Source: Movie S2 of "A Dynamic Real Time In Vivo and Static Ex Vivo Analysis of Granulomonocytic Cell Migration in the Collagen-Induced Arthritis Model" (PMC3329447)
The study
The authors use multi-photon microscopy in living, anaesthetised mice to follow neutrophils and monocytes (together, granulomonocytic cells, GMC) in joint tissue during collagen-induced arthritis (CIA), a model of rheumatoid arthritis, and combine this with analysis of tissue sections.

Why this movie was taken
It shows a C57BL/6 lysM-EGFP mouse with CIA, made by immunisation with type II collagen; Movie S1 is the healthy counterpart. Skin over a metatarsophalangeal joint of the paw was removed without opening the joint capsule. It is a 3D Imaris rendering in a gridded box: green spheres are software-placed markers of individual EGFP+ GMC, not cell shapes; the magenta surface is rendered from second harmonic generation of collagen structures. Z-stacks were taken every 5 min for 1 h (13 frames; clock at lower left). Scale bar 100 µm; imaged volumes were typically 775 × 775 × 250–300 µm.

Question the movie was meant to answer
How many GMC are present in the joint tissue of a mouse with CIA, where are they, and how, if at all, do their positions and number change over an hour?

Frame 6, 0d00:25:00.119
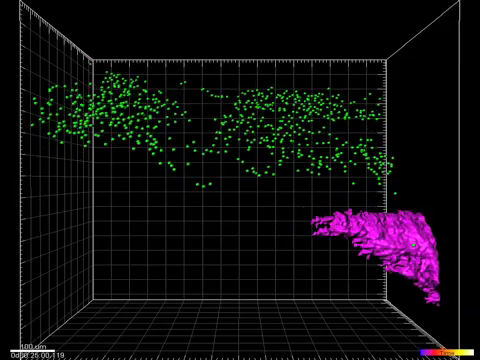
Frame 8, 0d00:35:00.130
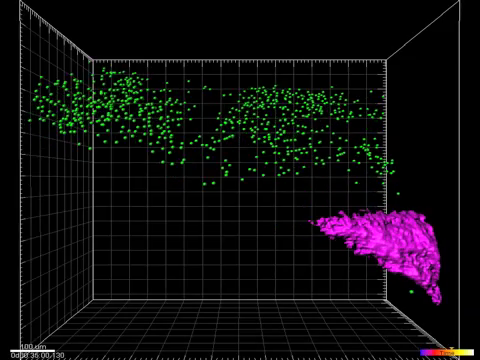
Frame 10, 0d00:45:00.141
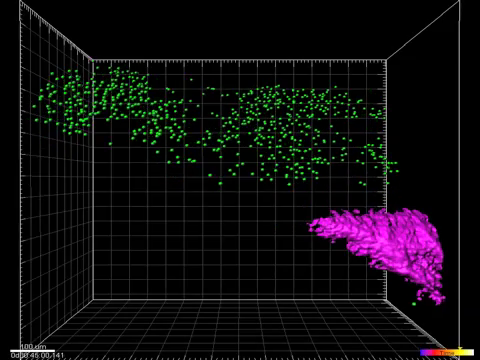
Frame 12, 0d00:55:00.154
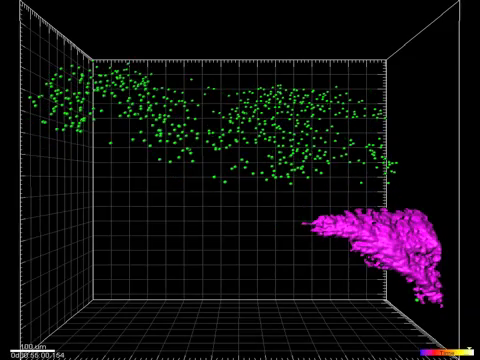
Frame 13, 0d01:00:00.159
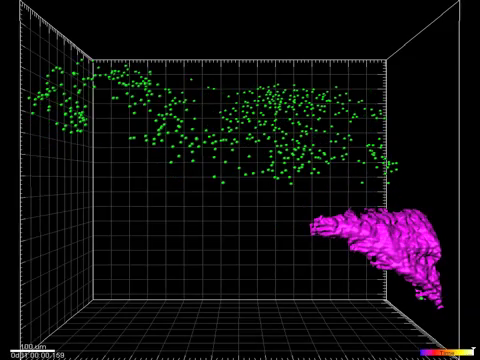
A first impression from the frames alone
The far GMC group hollows into an arch around a growing empty pocket. Seen: the far group does not thin evenly. Its lower margin retreats from about 40-45 min and a gap opens upward. By 60 min the remaining markers form an outer clump, an upper arc and a diagonal band around an almost empty pocket. The near group stays dense and isolated cells nearby barely move, so whole-field drift fits poorly. Inference: GMC may leave or die in one territory, be pushed aside by a local fluid pocket or swelling, or disperse from a swarm-like aggregate. A growing optical shadow, local focus change or dimming in a deeper part could produce the same pocket without cell loss. The notes report thinning. The new point is its shape: a front-like opening with surviving borders.

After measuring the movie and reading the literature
Inflammatory-cell markers vanish from one patch, leaving an arch
In one arthritic mouse joint, computer-placed markers of inflammatory cells disappear from the middle of one cell patch over about 20 minutes while much of the border stays marked, but the movie cannot show whether the cells left or merely became too dim, or moved too far out of view, to be counted.

The deciding test cannot be run: the movie holds software-placed balls, not the EGFP signal. What follows separates the pattern, which is measured, from its cause, which is not.

In this joint of an arthritic mouse the green balls form two patches. In the far patch, a drift-corrected circle keeps 35–41 markers until 35 min and then holds 27, 20, 13, 11 and 2, while the surrounding ring falls from 92 to 58. Thinning the earlier pattern at random, with or without a random walk around the published cell speed, never made an empty area this large: 0 of 500 runs in each of eight settings. Drift is zero during the last 15 min and the neighbouring patch lost 11%. Five detection settings agree. So the opening is real in the markers. Three points narrow it. The ring thins too. The gap is a notch open below, not an enclosed pocket. Progress is uneven, with 9 of the last 11 markers going in the final 5 min. It is one event in one animal; the healthy movie has too few cells to compare.

The cause is open. A cell that dims below threshold, or shifts a slice or two of 15 µm in depth, loses its ball outright (inference; step size). Borders gain nothing, so pushing aside is unsupported. Figure 2A shows what appears to be the same joint as an EGFP rendering, with a dim blurred centre and a dark notch holding faint specks. This fits weak detection, but true absence would also look dark. In Movie S3 collagen and cell signal fade in one zone over two hours while a neighbouring zone largely persists, so patchy loss occurs in this study, of unknown cause. Against a general optical loss, the near group and collagen here do not fade. Local tissue movement is possible: the left clump spreads upward by 18 px, though its lower edge stays put.

Real departure would need coordinated movement, because random walking fails and the paper reports random motion. I judge loss of detection most likely (about 55%), tissue movement next (20%), departure 15%. The "artefact" score is this judgement, not a proof.

All figures were opened; the text read does not describe the clearing and reports accumulation instead. The nearest independent paper opened concerns dispersal at zebrafish wounds. Only the time course of marker loss is left as new.

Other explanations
1. Coordinated departure of cells, about 15%. For: published speed 2.75 µm/min gives about 55 µm path in 20 min, the pocket radius; far markers are less stationary than near ones. Against: the paper reports random motion (index 0.3) and 0.8% directed cells, and random motion fails in simulation; the ring does not gain. Exit in depth or into vessels is not excluded.

2. Local tissue movement or swelling carrying cells sideways or out through the stack, about 20%. For: left-clump upper margin moves 85 to 67 px, frames 6–13, drift-corrected; the upper arc reaches the back-wall top edge. Against: the same clump's lower margin stays at 132–130, so it spreads rather than translates, and near upper margin stays 93–91. Whole-field in-plane drift is excluded.

3. A dense aggregate in the pocket that the spot finder cannot split, about 5%. For: clusters occur in S3 and S4. Against: the brightest area in Fig 2A is the left clump.

4. Local synchronous death, about 5%; no death marker, untested.

Projection: sphere size, a weak perspective cue, differs between arc (812±105), pocket (1036±60) and clump (1219±71) in frames 9–13, so the arch may combine different depths. The clump's straight right edge lies on the drawn box corner in the movie and in Fig 2A; unexplained.

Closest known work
Nearest: PMC3329447 (source, opened): same joint, notch visible in one Fig 2A still, not described or followed over time. What is left as new is only the measured time course of marker loss.
PMC6856356 (opened by keywords): zebrafish neutrophils cluster at wounds and disperse via Cxcr2, largely by random motion. Same: a local gathering can disperse. Differs: species, a defined wound, tracked neutrophils; no hollow arch seen in the passages read; and random motion does not reproduce this pocket.
PMC7417741 (opened by keywords): mouse synovium imaging; refraction limits depth and upright microscopes drift. Supports the optical/position reading; no pocket in the passages.
PMC7372224 (opened by keywords): swarming by calcium alarm signals; no void passage found.
PMC9686117 (abstract only): neutrophils can leave inflamed sites; general precedent.
Other searches returned no hollowing patch in a joint; they match titles and abstracts only.

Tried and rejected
Whole-field drift: rejected; measured drift is zero in frames 10–13 while the pocket goes from 20 to 2.
Even thinning, and thinning plus random walk: rejected.
My own detection threshold as the cause: rejected, five settings agree. This does not test the authors' Imaris threshold.
Displacement into the borders: no support.
Translation of the whole far patch: not supported, the clump's lower margin stays put.
Vanish in place versus move: 2-px matching cannot decide, spacing is close to the 5-min travel distance.
Fading before loss: uninformative, spheres are synthetic.
Depth from sphere size: weak; no correlation with height (rho 0.05, p=0.36).
S3 hole as a pure surface-threshold effect: not claimed, Fig 3A also darkens near the cluster.
Dating Fig 2A: timestamp unreadable.

